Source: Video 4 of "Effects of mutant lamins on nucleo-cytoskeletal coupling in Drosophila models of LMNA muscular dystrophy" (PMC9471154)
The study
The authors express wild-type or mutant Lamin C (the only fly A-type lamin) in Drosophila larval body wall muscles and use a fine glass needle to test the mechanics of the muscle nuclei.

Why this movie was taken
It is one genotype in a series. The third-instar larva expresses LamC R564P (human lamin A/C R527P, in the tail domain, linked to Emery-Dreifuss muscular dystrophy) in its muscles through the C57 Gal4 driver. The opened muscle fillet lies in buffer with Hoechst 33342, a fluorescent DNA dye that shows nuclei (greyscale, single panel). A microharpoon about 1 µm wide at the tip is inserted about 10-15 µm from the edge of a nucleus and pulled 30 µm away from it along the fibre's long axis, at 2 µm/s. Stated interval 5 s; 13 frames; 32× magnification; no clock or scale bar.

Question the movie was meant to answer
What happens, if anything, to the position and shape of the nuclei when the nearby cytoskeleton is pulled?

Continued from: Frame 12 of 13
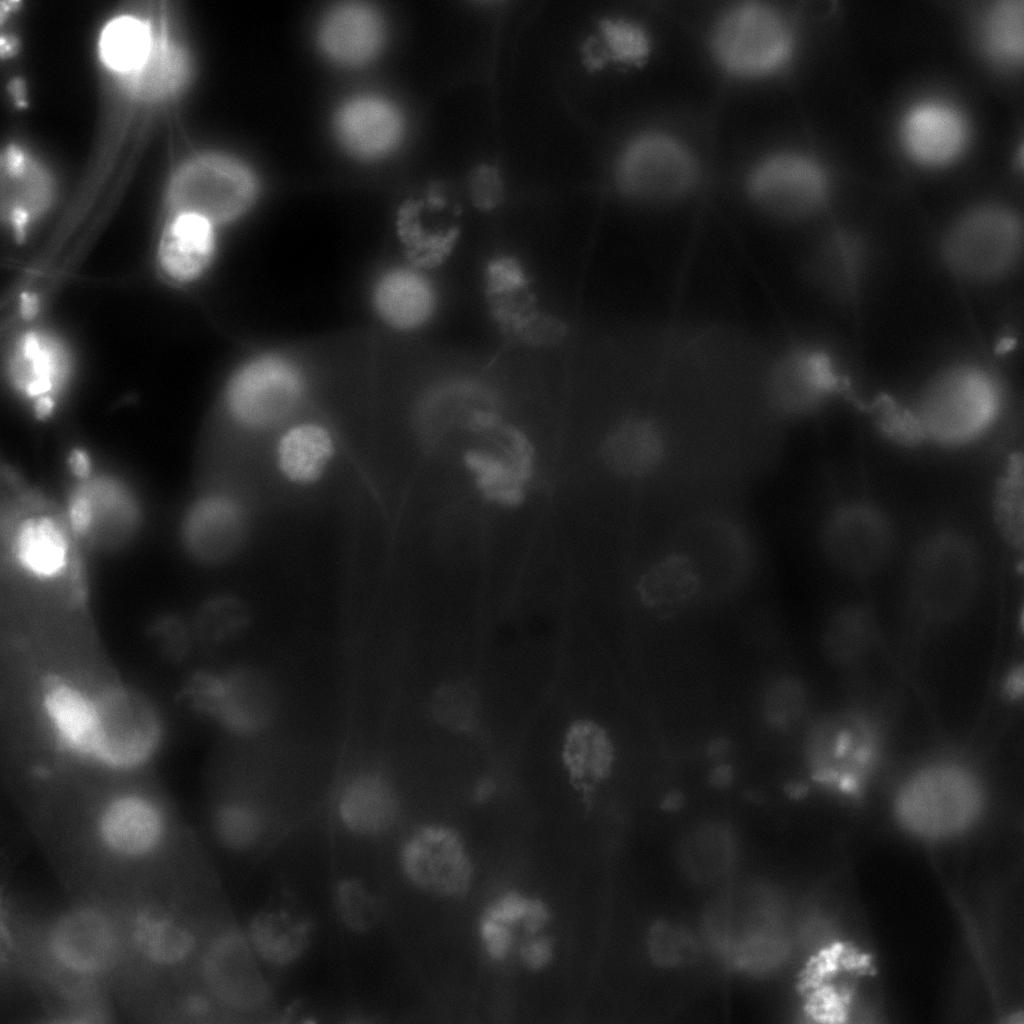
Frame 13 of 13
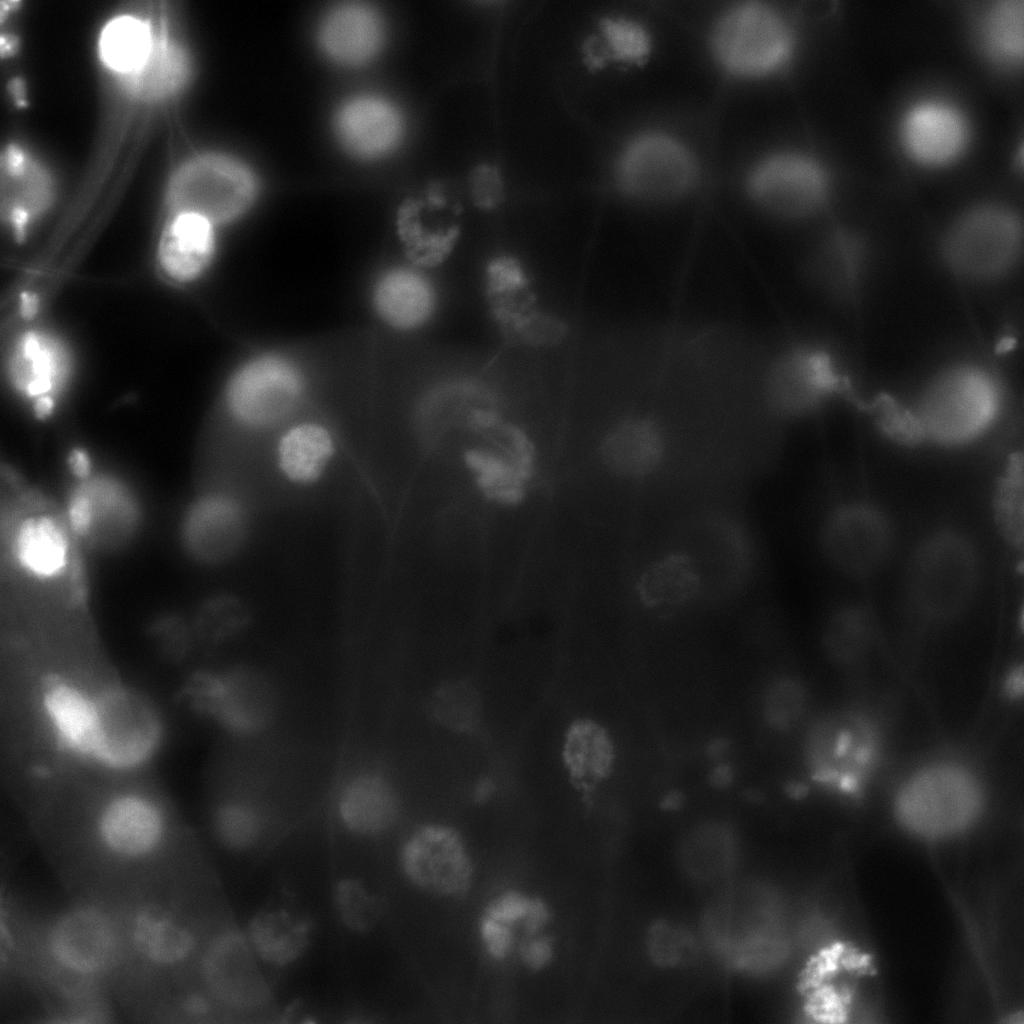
The released fibre has nearly settled. Its recovery has slowed to the limit of detection: in the last 5 s the notched nucleus shifts by no more than a trace, and the clumped nucleus behind it holds its place. This fits frame 12's decelerating creep, with the remaining elastic tension in the myofibrils probably almost spent against internal friction.

The notched nucleus keeps its irregular outline, with DNA strands still crossing the notch to the lobe. The notch was there before the pull, so the pull did not create it. Lengthwise the nucleus is back within about 1-2 µm of its starting place, but it still sits nearly 4 µm to one side, the offset it acquired as the needle came out.

Over the whole movie, pulling the cytoskeleton displaced this nucleus by less than half the needle's travel and stretched it modestly, and release reversed most of both. Some coupling therefore persists with R564P. Whether it is weaker than normal, or works through LINC complexes, needs the wild-type comparison.

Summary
A larval muscle fibre is one syncytium whose cytoskeleton is joined to the nuclear lamina by LINC complexes, so local force can reach distant nuclei. The nuclei are at rest at 0-5 s. From shortly before 10 s until about 25 s the needle advances, and the notched nucleus follows by a little under half its travel, about 13 µm. Including its small DNA lobe it also lengthens along the fibre and narrows, each by roughly 15-20%, although a change of focus may exaggerate this. Nuclei farther behind in the same line move less, a third to a half as far for the clumped one. Those ahead advance only about 2-3.5 µm.

The fibre then holds its strain until 40 s. Release between 40 and 45 s produces fast recoil that undoes about three quarters of the notched nucleus's displacement, followed by slow creep that has nearly stopped by 60 s. The nuclei end close to their starting positions along the fibre. The muscle therefore behaves as a mostly elastic, slightly viscous network.

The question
Pulling the cytoskeleton displaces the nearest nucleus toward the needle by just under half the needle's travel and stretches it modestly (frames 1, 4 and 7). Release largely reverses both changes (frames 10 and 13), leaving a small sideways offset. The movie answers the descriptive question fairly clearly for displacement and partly for shape, because the nucleus starts irregular and tilt or focus also alters its outline.

It shows that coupling remains in this presumed R564P muscle. In the companion movies, one nucleus each, the wild-type LamC nucleus follows by a little over a third of the needle's travel and the K521Q nucleus by only a few percent, so this nucleus shows no obvious loss of coupling. That agrees with a review that lists K521Q among the mutants with reduced coupling, and R564P neither there nor among those with increased nuclear strain (PMC12428385). The nucleus in Koi-depleted muscle, which lacks a LINC component, also follows by over 40%. Displacement alone therefore cannot separate LINC attachment from carriage in the myofibrils, and many nuclei are needed.

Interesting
1. Force travels mainly along the fibre. The clumped and distant patchy nuclei behind the notched one follow the pull, while a sharply focused, evenly filled nucleus to its side hardly moves (frames 1-7). Myofibrils may carry tension lengthwise with weak sideways links. I am moderately sure, since that nucleus could belong to another fibre. Label myofibrils and membrane, then compare pulls along and across the fibre.

2. The notched nucleus and the clumped one return lengthwise but finish about a quarter of a nuclear width to one side (frames 1 and 13). The notched one shifts sideways only as the needle leaves, together with nuclei ahead and behind, so withdrawal probably dragged the fibre (frames 9 and 10). The clumped one had already shifted during the pull and kept its offset, so its local links may have slipped or re-formed. The offsets are clear, the second cause is not. Repeat pulls with fiducial beads and labelled microtubules.

3. The gap between the lobe and the main DNA mass widens during the pull, and thin strands span the notch during the hold and, more clearly, after release (frames 7 and 13). Chromatin may rearrange around a nucleolus or lamina defect. Confidence is low because tilt, or a fine tracheal branch lying across the nucleus, could explain this. Image lamin, nucleolus and DNA in fast 3D.

